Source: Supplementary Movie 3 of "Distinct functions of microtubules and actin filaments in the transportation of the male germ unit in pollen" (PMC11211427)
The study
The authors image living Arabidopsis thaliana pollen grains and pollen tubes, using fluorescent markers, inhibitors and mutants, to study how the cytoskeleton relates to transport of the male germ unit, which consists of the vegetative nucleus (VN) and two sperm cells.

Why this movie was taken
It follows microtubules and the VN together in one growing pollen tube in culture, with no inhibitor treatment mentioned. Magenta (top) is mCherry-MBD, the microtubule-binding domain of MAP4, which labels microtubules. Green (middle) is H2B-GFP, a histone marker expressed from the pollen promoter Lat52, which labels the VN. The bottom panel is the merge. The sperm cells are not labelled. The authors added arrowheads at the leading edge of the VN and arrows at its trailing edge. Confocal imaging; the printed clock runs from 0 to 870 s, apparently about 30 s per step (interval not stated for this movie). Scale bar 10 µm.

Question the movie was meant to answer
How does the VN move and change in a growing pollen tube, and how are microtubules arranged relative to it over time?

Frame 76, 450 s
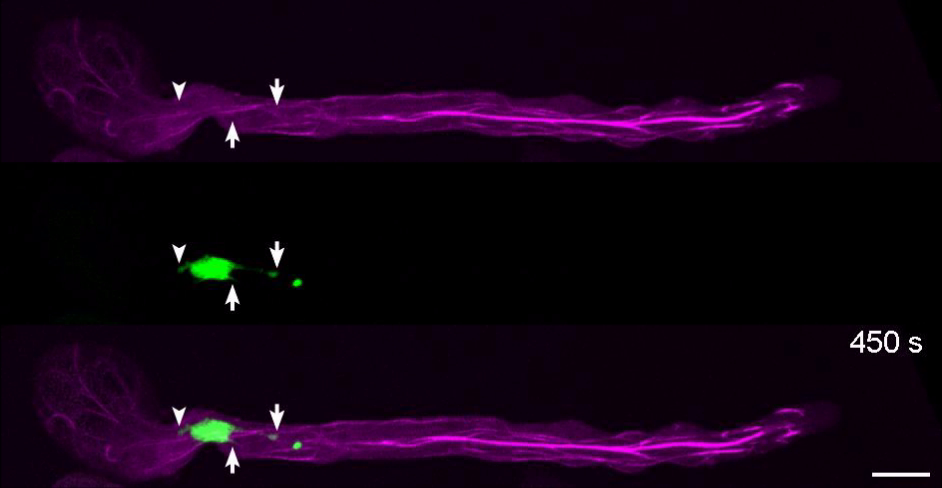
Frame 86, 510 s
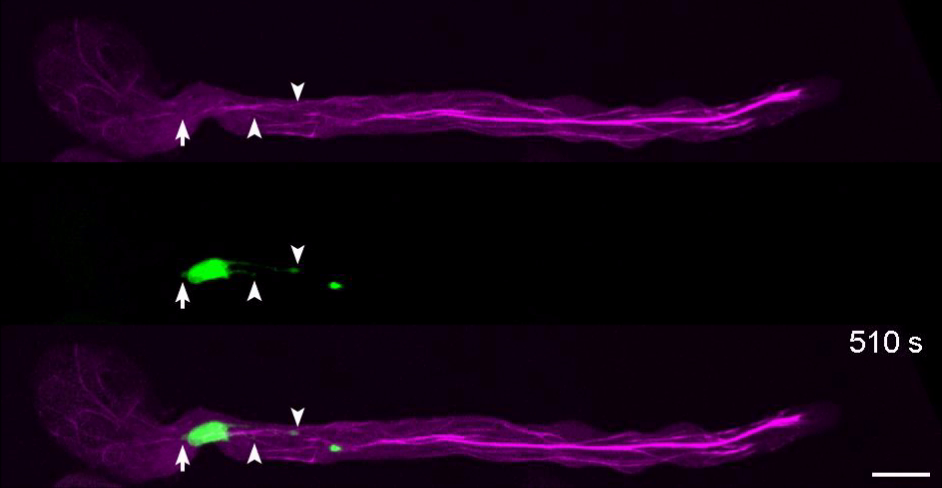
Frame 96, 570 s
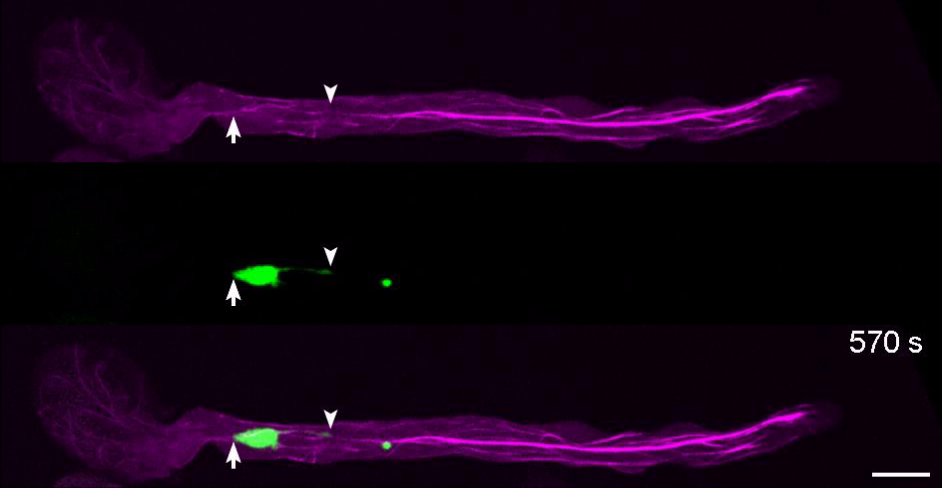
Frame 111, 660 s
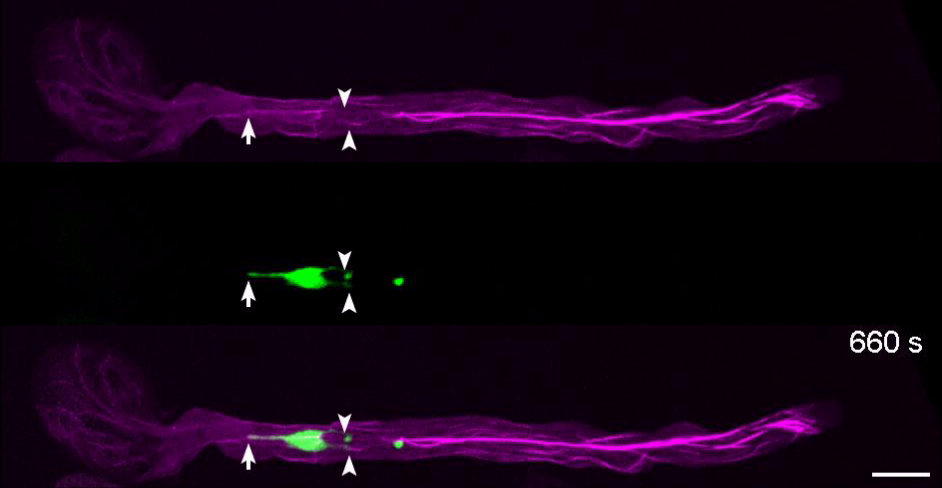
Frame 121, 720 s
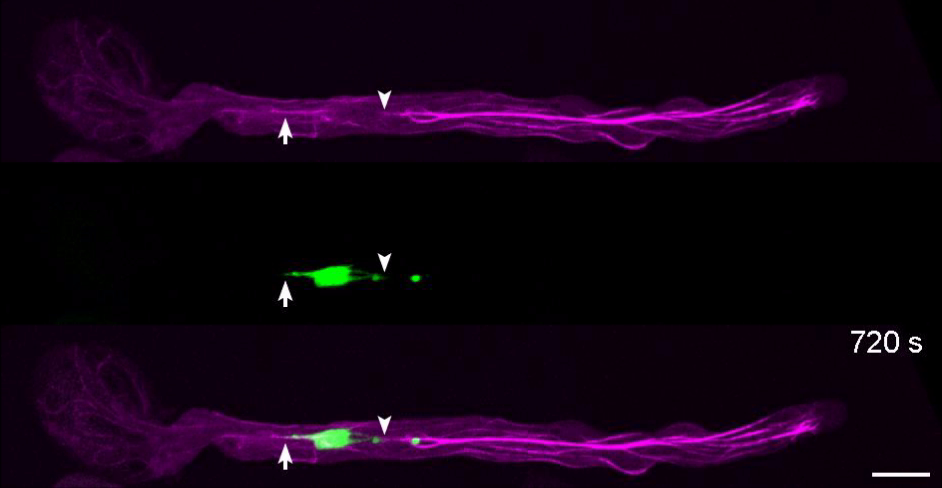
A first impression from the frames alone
A chromatin bead appears to leave the VN, travels alone for about 5–6 min, then rejoins it. Seen: the H2B-GFP thread to the bead is barely detectable at 420 s and not visible from 450 to about 780 s. During that time the bead keeps a compact shape and moves on a different schedule from the body. At 810 s a beaded neck joins it to the body, and it is still joined at 870 s. Inference: the bead is either a chromatin-filled lobe on a chromatin-poor envelope tube, or a micronucleus-like fragment that was recaptured. Either would be unusual for an interphase nucleus: the first means extreme, reversible chromatin partitioning, the second means transient fragmentation during normal transport.

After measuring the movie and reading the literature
Pollen nucleus trails a seemingly detached chromatin bead
In one growing pollen tube, a small blob of chromatin ran up to 22 µm ahead of its nucleus, with no visible link in 8 of the 12 images taken between 450 and 780 s, and then rejoined it; whether it was ever truly cut off could not be tested.

What could not be tested comes first. Whether the bead was cut off or tethered needs an envelope marker, unclipped stacks or a bleaching experiment; none exists for this movie. What follows is one bead in one untreated tube.

The vegetative nucleus is a floppy, lobed nucleus that is drawn out as it travels. Here a bead emerges from its front at 210-240 s, is threaded to it at 390 and 420 s, and runs ahead, to 22.6 µm from the body's centre at 540 s. In 8 of the 12 images from 450 to 780 s (510-720 s) a stretch of 14-42 px, up to about 7 µm, carries almost no recorded green. In the other 4 the gap is marginal. Bead and body are joined again in all 3 images from 810 s. The bead creeps forward at 420-480 s while the body backs away; later it stalls and the body catches up. Their velocities are too few and too loosely related (r = 0.43, n = 12) to argue for or against a link.

A faint link is the likeliest reading, at about 70%. The green background is clipped to zero, and a second thread, attached in neighbouring frames, drops to a few counts in places. In movie 4, a drug-washout tube with unclipped background, the path from body to tip bead stays above background in 3 of 5 frames profiled, including one bead that looks detached by thresholding. But in 2 of 5 it falls to background, and the background was not sampled beside the thread. Clipping alone may therefore not explain the gap, and real scission with recapture stays at about 18%.

From 600 s the bead lies at the thick microtubule bundle, with brighter microtubule signal at the bead than behind it in 7 of 7 images (180-237 against 90-142; images). This is position only: no random-position control was run, my automatic end-finder failed or put the end behind the bead, and no cause is shown.

Minutes-long separation was seen in 0 of 5 other movies; shorter threads with beads appear in 2 of 5, both washouts. The source paper shows the bead in Fig. 3e, its enlargements at 480 and 720 s leave it out, and the passages I read do not mention it. The nearest paper opened, PMC7529407, already describes this nucleus as thin and highly stretched; reversible microtubule-dependent nuclear stretching is reported in a fungus (PMC13556228). What remains new is a single lobe that becomes optically separate for about four minutes and rejoins.

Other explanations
1. True transient scission, then re-fusion or recapture (about 18%). For: dark gap at 8 of 12 time points, up to 42 px (about 7 µm); partly independent motion; dark paths in 2 of 5 movie 4 frames without clipping. Against: black clipping; visible thread before; near-vanishing attached thread; 3 of 5 movie 4 paths lit. Contact at 810 s does not show envelope fusion.
2. Link out of the imaged plane (about 8%). Methods give 0.5 µm step intervals for time lapses, so stacks were probably taken, but how this movie was projected is not established. Bead and flanking threads stay sharp.
3. Bead not VN chromatin, such as a sperm nucleus or autofluorescent body (about 4%). Against: visible origin in the VN tip; Lat52:H2B-GFP marks the VN; sperm normally trail the VN; it merges back. No sperm or DNA label was imaged.
4. Compression creating the bead: rejected, as it is tracked in every distinct image while separate.

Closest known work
Nearest opened: PMC7529407. Wild-type Arabidopsis VN in tubes is "thin and highly stretched", less so in wit12, attributed possibly to reduced forces. Same: cell, stretching, force idea. Left as new: a lobe that goes optically separate for minutes and rejoins, in one tube.
PMC8222917 (opened): review; VN irregular, often lobulated, changes shape while migrating; neutrophil lobes joined by thin DNA filaments. Differs: no chromatin-dark interval in the VN in the passages read.
PMC13556228 (opened): Podospora male nuclei stretch to 71 µm and relax, microtubules at the front; nocodazole stops it. Differs: fungus; no separated bead in the passages read.
PMC7921805 (opened): sperm cells move independently after germ unit disassembly; different object.
PMC8062503 (opened): no match in the passages read.
PMC6775453 (search abstract only): stretched, microtubule-dependent oomycete nuclei.
PMC11211427, the source, shows the bead in Fig. 3e. Goto 2020 and Zhou and Meier 2014, cited in PMC8222917, were not opened and could contain similar images.

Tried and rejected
Repeated frames: reduced to 30 real time points. Bead as noise or compression: rejected. Velocity coupling as proof of a tether: r = 0.43, lag-1 r = 0.41, lag-2 r = 0.18, inconclusive. Mass conservation on rejoining: body sum 219k to 247k, but saturation makes it unusable. Automatic detection of the bundle's rear end failed (returns its 300 px search limit from 720 to 840 s) and at 540-690 s placed the end behind the bead, at 342-380 px, so bundle claims rest only on local MT intensity and viewing. Movie 4 paths at about 3400 and 3480 s fall to background, against a simple clipping explanation. Movie 5: a stationary spot at x about 176 was ignored as not VN; a faint trailing spot at frames 302-312 was seen but not measured.

